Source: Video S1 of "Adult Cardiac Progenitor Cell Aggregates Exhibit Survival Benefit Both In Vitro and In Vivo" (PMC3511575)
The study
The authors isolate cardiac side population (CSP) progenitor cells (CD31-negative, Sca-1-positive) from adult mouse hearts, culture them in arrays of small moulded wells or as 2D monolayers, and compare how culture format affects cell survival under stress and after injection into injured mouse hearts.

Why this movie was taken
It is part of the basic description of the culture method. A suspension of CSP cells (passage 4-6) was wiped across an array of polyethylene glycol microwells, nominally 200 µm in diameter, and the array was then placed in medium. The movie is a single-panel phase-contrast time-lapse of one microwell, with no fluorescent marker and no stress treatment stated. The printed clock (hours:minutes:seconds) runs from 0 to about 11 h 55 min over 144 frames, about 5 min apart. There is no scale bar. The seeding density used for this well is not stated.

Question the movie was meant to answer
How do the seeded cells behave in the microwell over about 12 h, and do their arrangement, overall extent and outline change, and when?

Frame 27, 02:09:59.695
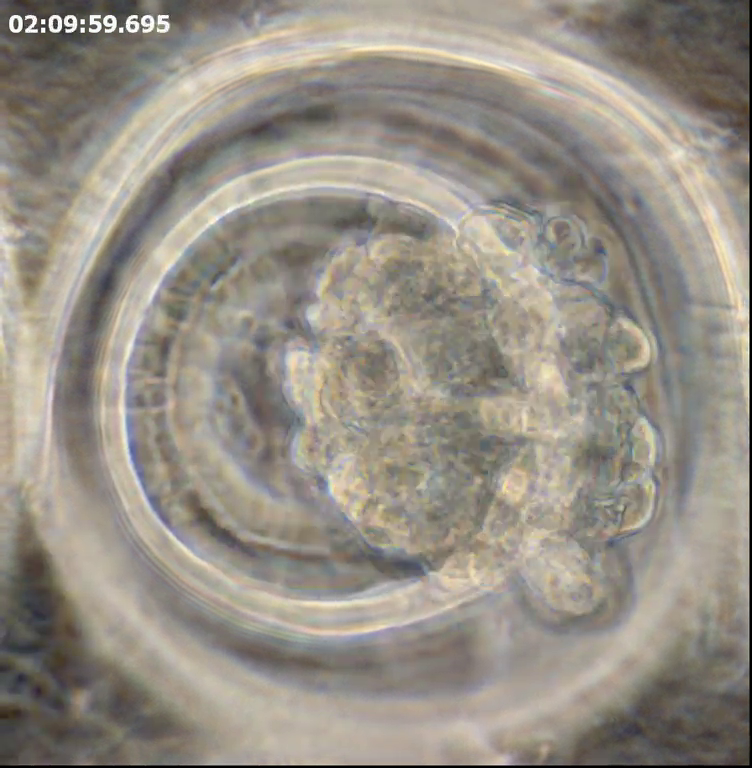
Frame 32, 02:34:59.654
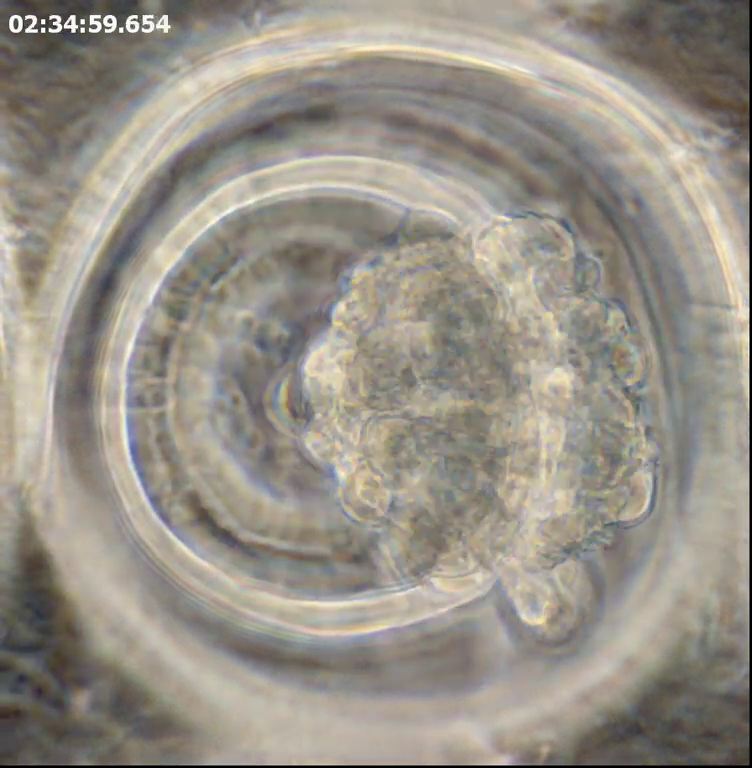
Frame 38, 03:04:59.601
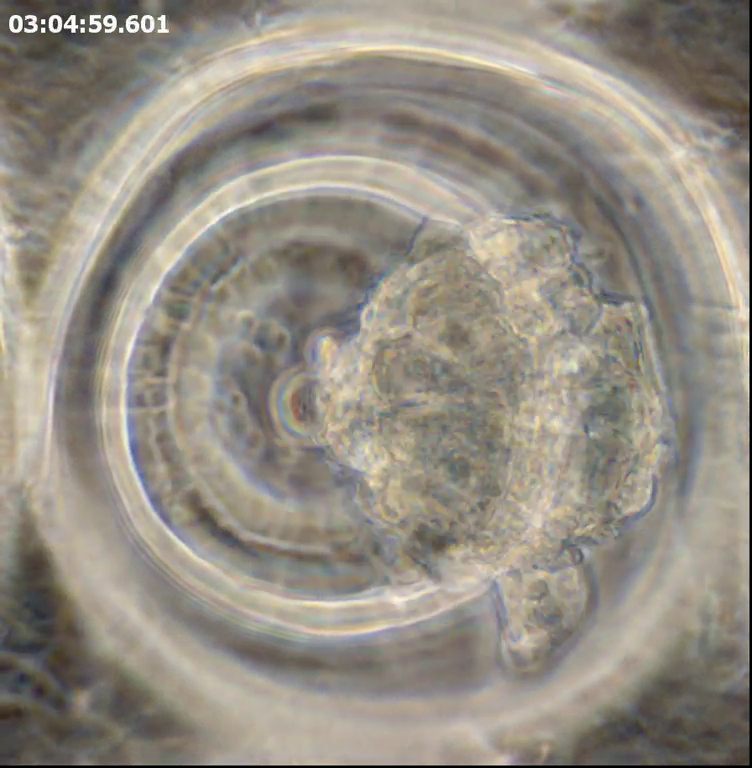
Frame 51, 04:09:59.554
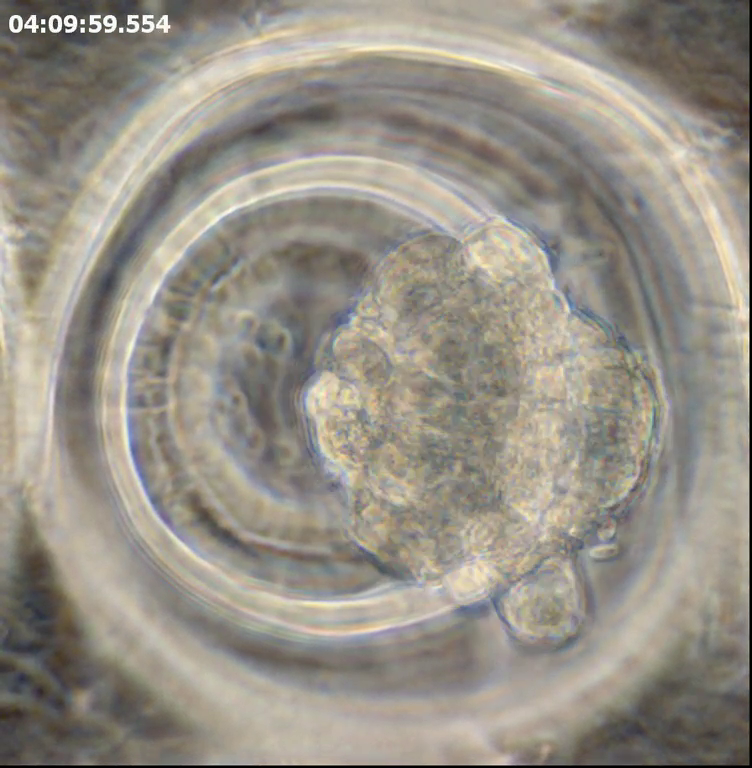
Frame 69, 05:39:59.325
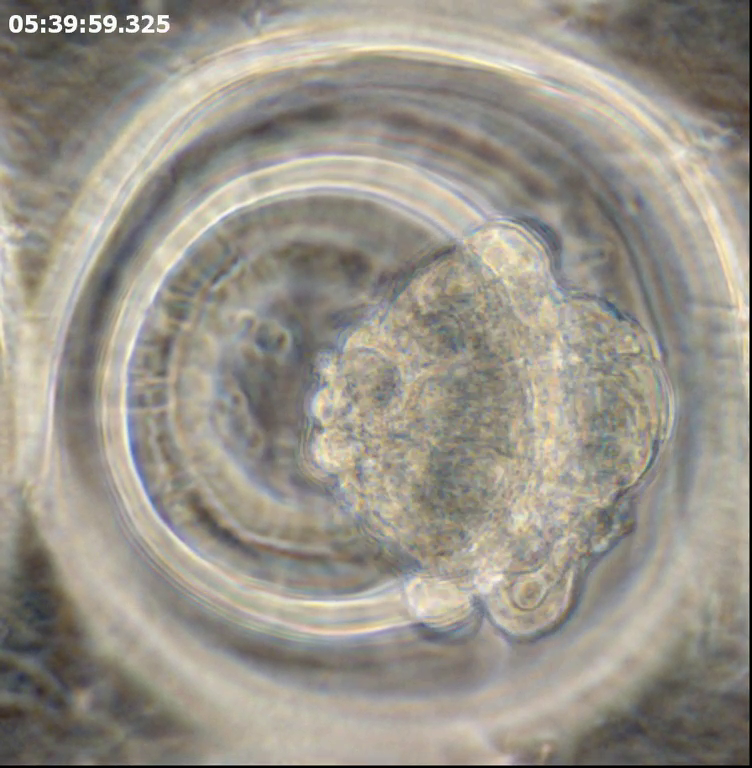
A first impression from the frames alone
A dark sphere about one cell wide stands out and sinks back three times near the same site. Seen: a ringed, dark-centred sphere protrudes at about 2:30-3:05, 3:45-3:50 and 4:35-5:20, and stands almost free at 5:05. Between episodes a rounded profile of similar size lies just inside the margin, and one is still visible to about 6:25. The sphere looks like the loose cells outside the well. Inference: one poorly adhesive cell may be repeatedly squeezed out and recaptured, perhaps by a tether. A giant bleb or a fluid-filled cyst that swells and empties is also possible. Return from near separation is unexpected for passive extrusion.

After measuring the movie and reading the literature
A loose cell slips in and out of view
In one filmed well, a round cell-sized body shows beside a forming heart-cell clump in three spells, and in four of six switches a faint disc inside the clump's outline takes over or gives way, as if the clump overlaps a loose cell; that it is one cell, or is pushed out and pulled back, is not shown.

What cannot be settled comes first. The film has no nuclear or viability label and one frame per 5 min, so whether one cell makes all three appearances is untested. It is one site in one well, with no second movie.

As the heart progenitor cells pull together, a dark-cored ringed sphere appears at the clump's free left edge in three spells: frames 31-38, 45/46-48 and 56-65. The clearest frames score 4.2-9.7 for circularity against at most 3.4 elsewhere in the clump; the partly covered frames rest on the eye. Drift and repeated frames are excluded. The site is looser than first reported, spanning about 85 px, more than the cell's width.

Does a hidden disc take over when the sphere goes? By eye, cleanly at 4 of 6 switches (38-39, 48-50, 55-56, 65-66). One switch speaks against it: the disc of frame 29 stays inside beside the sphere through 31-38. One (45-46) is ambiguous. A disc score exceeds the null's 95th percentile in 14 of 26 hidden frames against 3 of 17 visible ones, but in 0 of 6 frames of the first gap. Frames are not independent, so this is support, not proof.

The best account is one or more loosely held, rounded cells beside an overhanging edge: bright-ringed in clear medium, a faint disc where the clump overlaps them. Frames 58-60 show partial covering. The cell's sideways travel and the edge's advance are seen; what drives them is not. The look matches a loose cell outside the well and the size is that of one cell. A bleb or cyst is less likely because the first arcs already have full curvature. No tether is visible, though a thin one would escape.

The loose cell outside vanishes at the rim just before a ringed cell appears on the left edge in frame 15. This origin is inferred from one untracked step.

The whole source text describes only compaction and smoothing. Fig 2A, from this well, prints the sphere at 3 h without comment. Fig S1A shows dead-stained spots at an aggregate's edge even without stress, in another well, which fits but does not test a dying cell here.

PMC6023212 already reports cells attaching to, detaching from and joining microwell spheroids. What remains new is a close view of a possible repeat, in one well. It does not show extrusion and recapture, and interest is low.

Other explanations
1) Several loose cells taking turns (compatible with the projection account). For: coexisting disc in 31-38, outline beside the sphere in 45-47, 85 px site range. Against: never two red-cored spheres at once. About 0.3.
2) Active squeezing out and recapture, perhaps by a tether. For: return from near separation at 65-66. Against: no stalk seen; sideways travel and edge advance suffice. Not excluded: a tether below resolution. About 0.08.
3) Giant bleb or cyst swelling and emptying. For: round and transient. Against: the arc has the full curvature from its first frames (31-34), so it looks uncovered rather than inflated; a disc of similar size replaces it at 65-66. No nuclear label to settle it. About 0.07.
4) Dead cell moved by convection: a variant of the best explanation, untested here.
5) Imaging artefact, focus jump or splice: rejected (neighbouring structures unchanged).

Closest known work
Nearest: PMC6023212 (opened at keyword passages), time-lapse of human cells aggregating in agarose microwells; states that cells and clusters 'attached to/detached from or integrated into the main spheroid', giving abrupt circularity changes. Same: loose cells leave and join a forming spheroid. Differs: other cells, 4X bright field, no single cell followed. Left as new: only a close view of a possible repeat at one site, n=1 well, identity unproved.
PMC8074759 (opened at keyword passages): A549 cells join by exploratory protrusions, a possible tether mechanism; no repeated return in the passages read.
PMC11057410 (search opening only): attachment/detachment dynamics of myeloma cells.
PMC5624876 (search opening only): entosis stages; nothing here shows a cell inside another.
Searches in checks gave no report of one cell repeatedly leaving and re-entering a forming spheroid; titles and abstracts only.

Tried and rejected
Chained template matching: random interior patches score a median 0.77 and the chains lock onto static well marks, so it cannot show identity or absence. Free-half radial contrast saturates on a static well ring (about 37) and missed partial frames 31-33, 45, 56-57 and 60. Half-circle halo fits failed in several frames; no size trend claimed. Symmetry score is weak on faint discs, so low values in the gaps do not prove absence. Disc score is positive in gaps 2 and 3 but negative in gap 1. Height order of sphere and edge could not be decided.

